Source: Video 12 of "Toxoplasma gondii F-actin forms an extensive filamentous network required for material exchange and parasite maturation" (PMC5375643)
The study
The authors express an actin-chromobody (Cb), a single-chain camel antibody that recognises filamentous actin, in the parasite Toxoplasma gondii. They use it to image F-actin in live parasites and ask what actin does while parasites live inside a host cell, within a parasitophorous vacuole. Toxoplasma replicates by endodyogeny: two daughters are built inside a mother parasite.

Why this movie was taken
To examine actin during replication, by live imaging of intracellular parasites carrying two markers. Red is Cb-Halo (F-actin; unbound probe can also fluoresce). Green is a YFP-tagged GAPM membrane protein, used to follow the inner membrane complex (IMC), the membrane structure just beneath the plasma membrane. The caption names it GAPM3-YFP; the main text says GAPM1a-YFP. No drug treatment or gene deletion is mentioned. Single merged panel; one frame every 6 min; printed clock in h:min, 00:00 to 05:24. Scale bar 5 µm according to the video caption.

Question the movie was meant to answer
Where is the F-actin signal relative to the IMC of the parasites over time, and does either distribution change?

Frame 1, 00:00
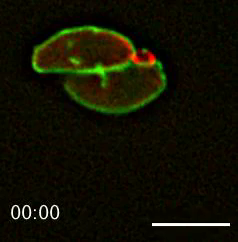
Two *Toxoplasma* parasites lie side by side, probably sisters from an earlier division and sharing one vacuole, although neither the vacuole membrane nor the host cell is labelled. Each is enclosed by its inner membrane complex (IMC), flattened sacs beneath the plasma membrane, which GAPM-YFP traces as a nearly continuous outline. In endodyogeny, two daughter IMC scaffolds grow inside the mother around dividing organelles; the maternal IMC is later dismantled, and the daughters stay joined posteriorly through a residual body. The Cb shows where actin filaments gather during this cycle, though its diffuse signal may include unbound probe.

F-actin is now concentrated in a small rounded body, just over 1 µm wide, wedged between the two parasites at one end. That position fits the residual body, which would make this end posterior. Weaker Cb signal lines the inside of the adjoining IMC in one parasite, while both cytoplasms carry only a dim haze. The parasites may be starting to divide: one contains two small internal GAPM patches, and the other a short GAPM-positive projection from the shared border. These could be early daughter buds, but IMC folds or GAPM in transit would look similar; only growth into paired cups would settle it.

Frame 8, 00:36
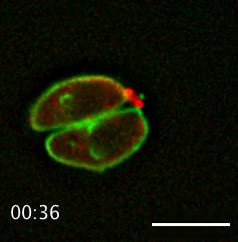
Both parasites are now probably building daughters. The small internal GAPM patches have opened into rings and hooks, first in the lower parasite and then in its partner. By 00:36 the upper parasite holds a C-shaped profile under 1 µm across. In the lower one, two short curved GAPM segments cap the apical side of a Cb-poor rounded area about 3 µm across. That area is too large to be an early bud and is probably the nucleus, so the segments may be two young buds at its apical edge. This strengthens the daughter-bud reading over folds or transit, but the parasites also shift and turn in the focal plane, so part of the change may be a new section through the same buds. The maternal IMC stays intact.

Meanwhile, the F-actin body at the presumed posterior remodels without dispersing. At 00:12 it is a closed ring about 1.3 µm across, with a centre as dark as the space outside the parasites. It then stretches into a loop between them and becomes a short, beaded bridge joining their ends. Filament rearrangement or a ring turning edge-on could both explain this. Cb still lines the upper parasite's posterior IMC but shows no clear enrichment on the buds, so early IMC assembly proceeds without an obvious F-actin coat.

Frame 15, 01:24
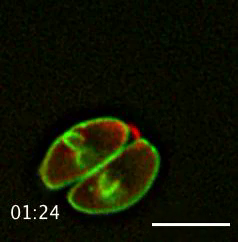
Both parasites are now clearly in endodyogeny: the internal GAPM hooks have grown into cups. By 01:12 the upper parasite holds two side by side, and by 01:24 they are over 1 µm across. Its partner has a deep U-shaped profile with a fainter one beside it, probably its second daughter. This growth makes folds or transit unlikely, though changing focus still alters the outlines. Most cups open toward the F-actin bridge, supporting that end as posterior, since daughter IMC is known to extend from apex to base. The maternal IMC remains intact.

F-actin stays posterior. The beaded bridge becomes a smooth arch by 01:00, then looks shorter, while still joining the two ends as the parasites turn together, consistent with a lasting connection. Cb inside the upper parasite's posterior IMC brightens into a cap around 00:48, fades, then spreads more diffusely, suggesting a changing filament pool. A weaker patch appears at its partner's posterior tip at 01:24. The growing cups still show no distinct Cb coat.

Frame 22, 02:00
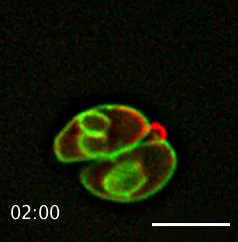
The daughter IMCs are now elongating inside both mothers, with the maternal IMC still intact. In the upper parasite the paired cups lengthen steadily to about 2 µm, open mostly toward the posterior, and come to fill much of the mother's width. In its partner the U becomes a broad barrel more than 2 µm long, with a fainter second profile beside it around 01:48. The barrel's fine lengthwise streaks may be the daughter IMC surface seen face-on, or two overlapping buds. The Cb-poor zone behind the upper cups is probably the nucleus, which daughters are known to engulf as they extend.

F-actin remains mainly posterior. The bridge bows outward into a hooked loop but still joins both parasites, even as their apical ends splay apart, supporting a posterior tether. The upper parasite's Cb cap, which had faded, re-forms and spreads along its posterior IMC. The patch in its partner does not persist as a distinct focus. Where the two upper cups press together, a Cb stripe under 1 µm long stands out at 02:00 from equally GAPM-rich IMC elsewhere. It could be filaments or maternal cytoplasm trapped between the buds. The rest of the elongating IMC still lacks a clear F-actin coat.

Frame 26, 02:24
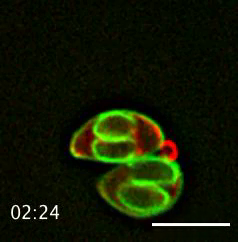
The daughters keep elongating inside intact maternal IMCs. The upper parasite's paired scaffolds reach about 2.6 µm, closed apically and open toward the mother's posterior. In its partner, two daughters about 3 µm long are resolved, the second coming back into view beside the first around 02:12. This pair swings round until the bright, closed ends face the F-actin bridge, so the earlier rule that cups open posteriorly does not hold here. The bridge stays attached, suggesting that the buds reoriented within their mother, although tilt through the focal plane may exaggerate the turn.

Cb now marks the border between the two upper daughters for about 2 µm, up to roughly twice as bright as on equally GAPM-rich IMC along the lower flank, and then forms patches behind both open rims by 02:24. This could be F-actin gathering between the daughters and at their basal ends, or maternal cytoplasm squeezed between them and around the nucleus. The posterior cap persists, while the bridge shortens into a beaded rod and reopens as a loop, still linking the mothers. The lower pair shows no such Cb between its daughters, so this is not a general coat on growing IMC.

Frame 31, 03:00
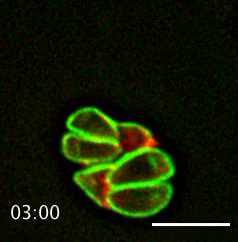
Both mothers are giving way to their daughters, which emerge in opposite directions. The lower pair breaks out first, around 02:36: the faint maternal IMC beyond the daughters' closed ends disappears, and their rounded apices become the parasite surface. The upper pair emerges by 03:00, away from the F-actin bridge. Maternal material shrinks to a GAPM-lined remnant behind each pair's tapered bases. Elsewhere, maternal IMC is known to be dismantled and partly recycled into daughters, while maternal plasma membrane covers them; the latter is unlabelled here.

F-actin is redistributing to the basal ends. In the lower parasite, Cb gathers from about 02:48 into a band where both daughters meet the remnant, strengthening the case for basal F-actin and probably marking a new residual body. The old bridge collapses into a compact focus at the upper remnant's tip; it touches a lower daughter's flank but no longer clearly links the parasites. The upper remnant retains diffuse Cb. Faint GAPM patches inside the lower daughters may be protein in transit.

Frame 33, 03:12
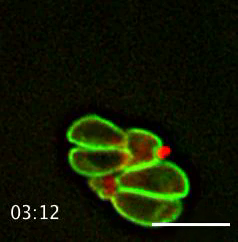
The two mothers are being dismantled at different rates, the lower one well ahead. Its remnant contracts from a cone into a small, rounded body behind the daughters, then becomes crumpled, with a dimmer, broken GAPM outline. This fits maternal IMC being broken down or absorbed, although a change of focus could exaggerate the loss. Its Cb band condenses into a compact patch between the daughters' bases, strengthening the case for a new F-actin-containing residual body. The upper remnant keeps its size, a GAPM outline and diffuse Cb.

The old bridge's F-actin is now a bright, rounded focus just under 1 µm wide, outside the upper remnant's GAPM outline and separated from its interior by a GAPM-lined edge. It was probably always outside the maternal IMC, in the old residual body, and may be left behind as the connection retracts. The upper daughters' bases broaden and gain Cb overlapping GAPM, suggesting that basal F-actin is building there too; maternal cytoplasm being taken in could look similar. Their sides still lack a clear Cb coat.

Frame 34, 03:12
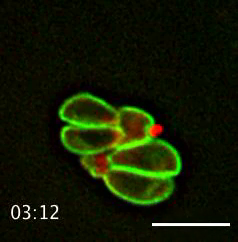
The parasites did not visibly change: the printed clock still reads 03:12, and all four daughters, both maternal remnants and every Cb-positive structure keep their shapes and relative positions. The whole group is displaced as one rigid unit, so this is a repeated or re-registered image and not parasite movement within the vacuole.

This frame therefore adds no independent evidence about how fast the maternal IMC is being dismantled or F-actin is redistributing. The state remains as described: the old bridge's F-actin sits as a compact focus outside the upper remnant, the lower daughters share a Cb patch between their bases, and the upper daughters carry weaker basal Cb. Small differences in Cb brightness or texture between the two images should not be read as filament turnover.

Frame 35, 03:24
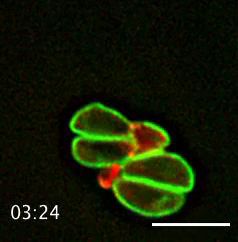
The lower division has moved from dismantling the mother to forming an F-actin-rich residual body. The lower remnant's GAPM outline drops to about a third of its earlier brightness, leaving only a faint thin rim, while its Cb patch brightens and spreads into a partly hollow body about 1.5 µm across, still pressed against both daughters' bases. Maternal IMC has probably been broken down or absorbed as filaments assemble or gather beneath what remains, although a focus change could add to the contrast.

The upper division seems to follow the same sequence later. Its remnant tapers but keeps a bright GAPM outline along its outer side, which opens beside one daughter's base. Cb rises inside it, and bright foci appear at both outer corners where the daughters meet it, strengthening the case for basal F-actin.

The old bridge's compact focus has vanished from outside this remnant. Cb now lies just inside the nearby tip, so the focus may have been taken in, but disassembly or movement out of focus is equally possible. Cb rises in the lower remnant as well, which the focus did not touch, so it cannot account for all of the change. The daughters' sides still lack a clear Cb coat.

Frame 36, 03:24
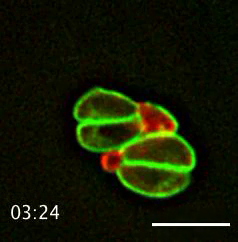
The F-actin-rich remnants behind both daughter pairs are still remodelling. The clock repeats 03:24 but advances only every second frame, and the shapes change, so this is a new image probably about 6 min later; a different focal plane could contribute.

The lower residual body rounds up from an open, irregular form into a compact body about 1.4 µm across, still against the daughters' bases. Cb forms a rim around a dimmer centre, suggesting a cortical filament shell around leftover cytoplasm. A thin, dim GAPM outline still follows the outer face of this rim, so some maternal IMC probably remains around the shell. A contractile shell could explain the rounding, but so could membrane tension as the IMC thins.

The upper remnant does not shrink, but Cb brightens through most of its interior, with a focus persisting at its tip. GAPM still lines its outer side and remains missing beside one daughter's base, so actin is accumulating before IMC removal is complete. The two corner foci are no longer distinct, weakening the earlier case for lasting basal structures there. The daughters' sides remain without a clear Cb coat.

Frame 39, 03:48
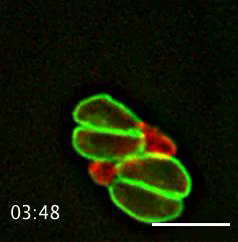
The upper division now loses most of its maternal IMC: the GAPM outline of its remnant drops to less than half by about 03:36 and to a faint line by 03:48, leaving a wedge bounded mainly by Cb. Maternal IMC has been shown by photobleaching elsewhere to be internalised and recycled into daughters (PMC4134349), which probably happens here too, and F-actin persists as it fades. Cb first brightens along the outer edge, then surrounds a dim pocket near the tip as the wedge narrows, suggesting cortical filaments around leftover cytoplasm. Cb also reaches the tapered base of the outer daughter, consistent with a remaining connection.

The lower residual body does not keep compacting. It broadens to about 1.8 µm while staying against both daughters' bases, and its Cb rim becomes patchier, so the earlier rounding was not steady contraction, though its orientation may also have changed. Its GAPM outline is brighter again at 03:36 and then dims, so maternal IMC still wraps this body and its clearance is gradual. Overlap of Cb and GAPM where the upper remnant presses on a lower daughter's flank is probably just contact; elsewhere the daughters' sides still lack a clear Cb coat.

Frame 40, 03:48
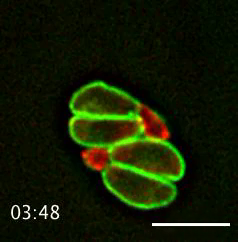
The residual bodies keep remodelling their F-actin while the four daughters hold their shape, so the changes are now concentrated in the leftover maternal material. The clock repeats 03:48, but the Cb pattern differs, so this is a new image, probably about 6 min later, and a small focus change could contribute.

The upper remnant slims into a narrower wedge behind its daughters. The dim pocket near its tip gives way to a bright Cb focus there, probably filaments regrouping rather than net assembly. A thin GAPM line is still visible along its outer side, so maternal IMC removal is not complete.

In the lower residual body, Cb again forms a more continuous rim around a dimmer centre, with two outer foci, supporting a shifting cortical shell and not progressive compaction. A thin GAPM line runs round almost all of its outer face, just outside the Cb, which fits filaments lying beneath leftover maternal IMC.

Cb–GAPM overlap fades where the upper remnant touches the lower daughter's flank, as expected for contact. It persists at the inner upper daughter's base, keeping basal F-actin plausible there.

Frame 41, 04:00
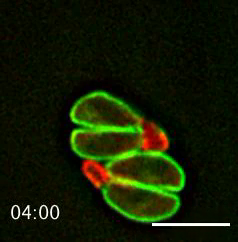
The daughters keep their outlines while F-actin in both residual bodies reorganises toward the periphery, so remodelling is still concentrated in leftover maternal material. The lower body changes from a rounded mass into a flattened oval about 2 µm by 1 µm across the daughters' bases, with Cb forming a nearly continuous rim around a much dimmer interior. This strengthens the cortical-shell reading, although a turn or change of focal plane could contribute to the new shape. Its GAPM outline fades at the same time, as expected if the last maternal IMC is being cleared there.

Cb also newly overlaps GAPM for about 1 µm along the lower daughters' shared posterior border. Filaments may extend from the residual body between them or gather along their basal IMC; blur from material above or below could look similar.

The upper remnant broadens into a blunt wedge instead of continuing to slim. Its tip focus spreads along the outer edge, and another patch appears beside the inner daughter's base. Distinct Cb–GAPM overlap at that base weakens, so the earlier basal signal there was not stable. The GAPM line on the outer side is clearer than before, so this body still carries maternal IMC.

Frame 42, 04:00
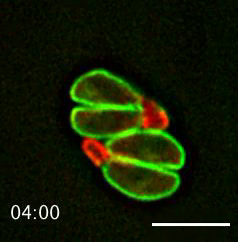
The parasites did not visibly change. The clock still reads 04:00, and all four daughters and both residual bodies keep the same outlines, contacts and Cb pattern while the whole group is displaced as one rigid unit. This is almost certainly the same time point re-registered, as at 03:12, and not movement of the parasites within their vacuole.

The image therefore cannot show whether the lower residual body's Cb rim is stable, or whether the Cb–GAPM overlap along the lower daughters' shared posterior border lasts. Seeing both again here is not independent confirmation. The arrangement remains as described: F-actin is concentrated in the leftover maternal material behind each daughter pair, while most of the daughters' IMC carries no clear Cb coat. Only a later time point can separate filaments extending between the lower daughters from out-of-focus blur.

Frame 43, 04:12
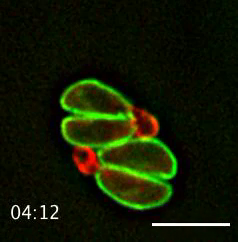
Both residual bodies now have a Cb rim around a dimmer interior, so the upper division has caught up with the lower one in cortical F-actin organisation. The upper body rounds from a blunt wedge, and its interior dims sharply while Cb persists along its outer edge. The GAPM line there dims but is still visible, so the shell forms while some maternal IMC remains. Filaments probably moved to the cortex or the interior pool disassembled, though a focus change could exaggerate the contrast.

The lower body swells from a flattened oval to about 1.7 µm across, and its GAPM outline has faded to a level that the strong Cb signal alone could produce, so its maternal IMC is now probably gone. Its dark pocket lies away from the daughters, and Cb is thickest on the side facing them. The pocket is darker than the parasites' cytoplasm, so it may be a vacuole or organelle that excludes even unbound probe.

Cb–GAPM overlap largely fades from the lower daughters' shared border, so it was not a stable structure, but reappears at the inner upper daughter's base. Overlap at the lower daughter's flank again coincides with contact. The daughters otherwise keep their shape, without a clear Cb coat.

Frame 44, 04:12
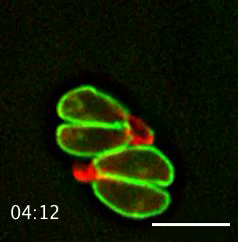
The residual bodies keep redistributing their F-actin while the daughters hold their shape. The clock repeats 04:12 but the Cb pattern changes, so this is a new image, probably about 6 min later, and a focus shift could contribute.

The lower body loses its closed rim: Cb collapses into a dense mass against the daughters' bases, and the dark pocket now seems open on one side. The shell may have rearranged around the pocket, or the section may now cut past its wall. Cb–GAPM overlap returns for about 1 µm along the lower daughters' shared border, continuous with this mass. Its recurrence in the same place makes filaments reaching between the daughters more plausible than I suggested, though blur remains possible.

In the upper body, Cb shifts from the outer edge toward the side facing the lower daughter, around a still-dim interior. A GAPM patch remains at its outer tip, so some maternal IMC probably persists. Overlap at the neighbouring flank disappears, again fitting contact, but persists at the inner upper daughter's base.

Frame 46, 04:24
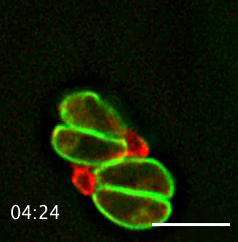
The residual bodies behave as deformable F-actin shells, changing shape within minutes while the daughters' IMCs keep their form. The lower body first stretches into a large, thin-rimmed triangle reaching from its daughters' bases to the flank of the inner upper daughter, then shrinks into a closed oval about 1.5 by 1.9 µm. Its lost rim at 04:12 was therefore temporary or due to sectioning. Swelling followed by shrinkage could reflect cortical tension or pushing by the shifting parasites. Its interior retains dim Cb, making leftover cytoplasm more likely than the single excluding vacuole I suggested.

The upper body briefly forms a ring around a dark centre, then regains a wedge with a Cb focus at its corner. Its GAPM trace fades while it is a ring and then shows again as a faint patch on the outer wall, so a little maternal IMC probably still moves in and out of the section.

Cb strengthens inside the base of the inner upper daughter as a streak about 1 µm long, favouring basal F-actin linked to the residual body, while overlap along the lower pair's shared border fades again. The outer upper daughter's blurred GAPM edge probably reflects tilt and not IMC loss.

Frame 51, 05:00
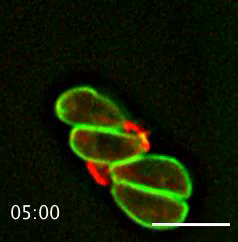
Both residual bodies give up their rounded form, and their F-actin reorganises into flattened arcs behind the daughters. The upper one first rounds into a Cb ring, then near 04:48 sends out a Cb-positive, GAPM-negative rod about 1.4 µm long. By 05:00 the rod is gone and Cb curves over both daughters' bases. The rod resembles the F-actin tubules described between parasites in other vacuoles, but it reaches no partner here, and it may have retracted, disassembled or left focus.

As this body flattens, the inner upper daughter's visible base reaches about 1 µm further back and occupies the former space. Its apex moves only 0.3–0.5 µm relative to its sister, so part of this is a real slide and the rest is probably the base tilting into the section. It may have squashed the residual body, or actin contraction may have drawn it in. Cb now overlaps GAPM at its posterior tip, while the streak inside its base has faded.

The lower body condenses from a ring into a compact mass, then a curved band. A GAPM speck sits on the upper body's outer wall at 04:36 and another at its inner edge soon after. They could be the last maternal IMC, a glimpse of a daughter's base, or GAPM vesicles, which travel along Cb filaments in another vacuole from this study.

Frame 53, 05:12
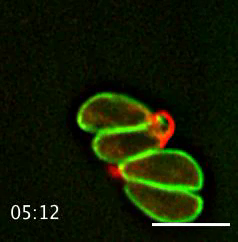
The two residual bodies now diverge: the upper one reopens into a Cb shell, while the lower one loses visible F-actin. The upper arc first thickens into a blurred mass, then becomes a ring about 1.5 µm across around a dark pocket. The flattening at 05:00 was therefore reversible and not an end state. As the ring forms, the inner upper daughter's visible base withdraws by roughly half a micrometre and its GAPM edge blurs, again fitting a tilt. The strongest basal Cb–GAPM overlap moves to its sister's tapered tip, consistent with both daughters remaining joined to this body.

A GAPM patch reappears at the pocket's inner edge, probably leftover maternal IMC or part of a daughter's base cut by this section.

The lower body shortens from a 2 µm band to a small focus about 1.2 by 0.7 µm, pressed against one daughter's base, and its total Cb falls by more than half. Filaments may be disassembling or leaving focus; condensation alone would not lower the total. The daughters' sides still lack a clear Cb coat.

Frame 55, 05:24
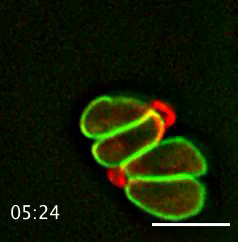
The upper inner daughter now has a distinct F-actin pool at its own base, separate from the residual body. That body's ring flattens into a hollow arc about 1.6 µm long and shifts outward, while the daughter's blunt base returns to the space. Cb lines or overlaps the inner face of its GAPM-marked posterior IMC for nearly 2 µm, with a thin gap from most of the arc. This recalls the cap in its mother at 00:00 and is the clearest case for basal F-actin, though optical blur limits exact placement. The GAPM patch seen at 05:12 merges into this base, so it was probably daughter IMC.

The lower residual body recovers, first as a bright rod, then as a hollow body about 1.3 µm across touching both daughters' bases. Its F-actin was therefore not lasting loss at 05:12; it probably left focus or condensed briefly. Through division, the IMC is rebuilt while F-actin stays mainly posterior and between daughters, without a clear coat along their sides.

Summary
In endodyogeny, two daughters build their own IMCs inside a mother, whose IMC is then dismantled, leaving a residual body at their posterior ends. Two neighbouring *Toxoplasma* did this nearly in step, the lower slightly ahead. At 00:00, F-actin was concentrated between them, probably in the residual body of an earlier division, with weaker Cb along one posterior IMC. Small GAPM structures became recognisable daughter buds by 01:24 and elongated scaffolds by 02:24, inside intact maternal IMCs. Daughters emerged from about 02:36 (lower pair) and by 03:00 (upper pair), in opposite directions.

Maternal GAPM then faded from the remnants, sharply by 03:24 below and 03:36 above, but thin outlines lasted until about 04:00 below and traces until about 04:36 above. It was probably internalised and recycled into the daughters, as shown elsewhere (PMC4134349). The old F-actin bridge had collapsed by 03:00, and Cb gathered in both remnants. These became F-actin-rich residual bodies that kept changing shape until 05:24, while the daughters largely kept their form. F-actin probably helps hold daughters together here, but no perturbation tested that.

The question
Partly answered: the broad pattern is clear, the fine relationship is not. Both distributions change. GAPM moves from two maternal outlines (00:00), through internal buds (01:24–02:24), to four daughter outlines (03:00 onward), while maternal GAPM fades gradually around the residual bodies. Strong Cb moves from one body between the mothers (00:00) to two residual bodies behind the daughter pairs (03:48, 04:12, 05:24). There it first lies inside a thinning maternal IMC, and mostly outside daughter IMCs. Overlap with daughter IMC is local: between the upper buds (02:00–02:24), at daughter bases, and clearest in one daughter at 05:24; no lasting coat covers growing buds or daughter sides. Blur, focus changes and unbound probe prevent exact placement or ruling out sparse filaments. This is one vacuole. The clock advances only every second frame, and five frames are shifted copies of the one before, so they add no evidence.

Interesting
1. The residual bodies alternate between hollow, compact and flattened forms (03:48–05:24). A contractile actin cortex could do this; so could membrane tension, squeezing or tilt. Reshaping is fairly certain, the mechanism is not. Fast 3D imaging with acute actin disruption or loss of myosin I, a residual-body motor needed for communication between parasites (PMC5477499), would help.

2. The lower daughter pair turns inside its mother, and the two pairs end with residual bodies at opposite sides and no visible Cb bridge. The sister divisions may have lost their connection, or a thin tubule may be out of focus. I am moderately confident of the arrangement, unsure of disconnection. Photobleaching a cytosolic marker could test exchange.

3. Only one daughter shows a strong posterior Cb band at 05:24, resembling the mother's cap at 00:00. Daughters may differ in basal actin, or the section may favour one. Confidence is low. 3D imaging with a basal-complex marker across many divisions would test it.

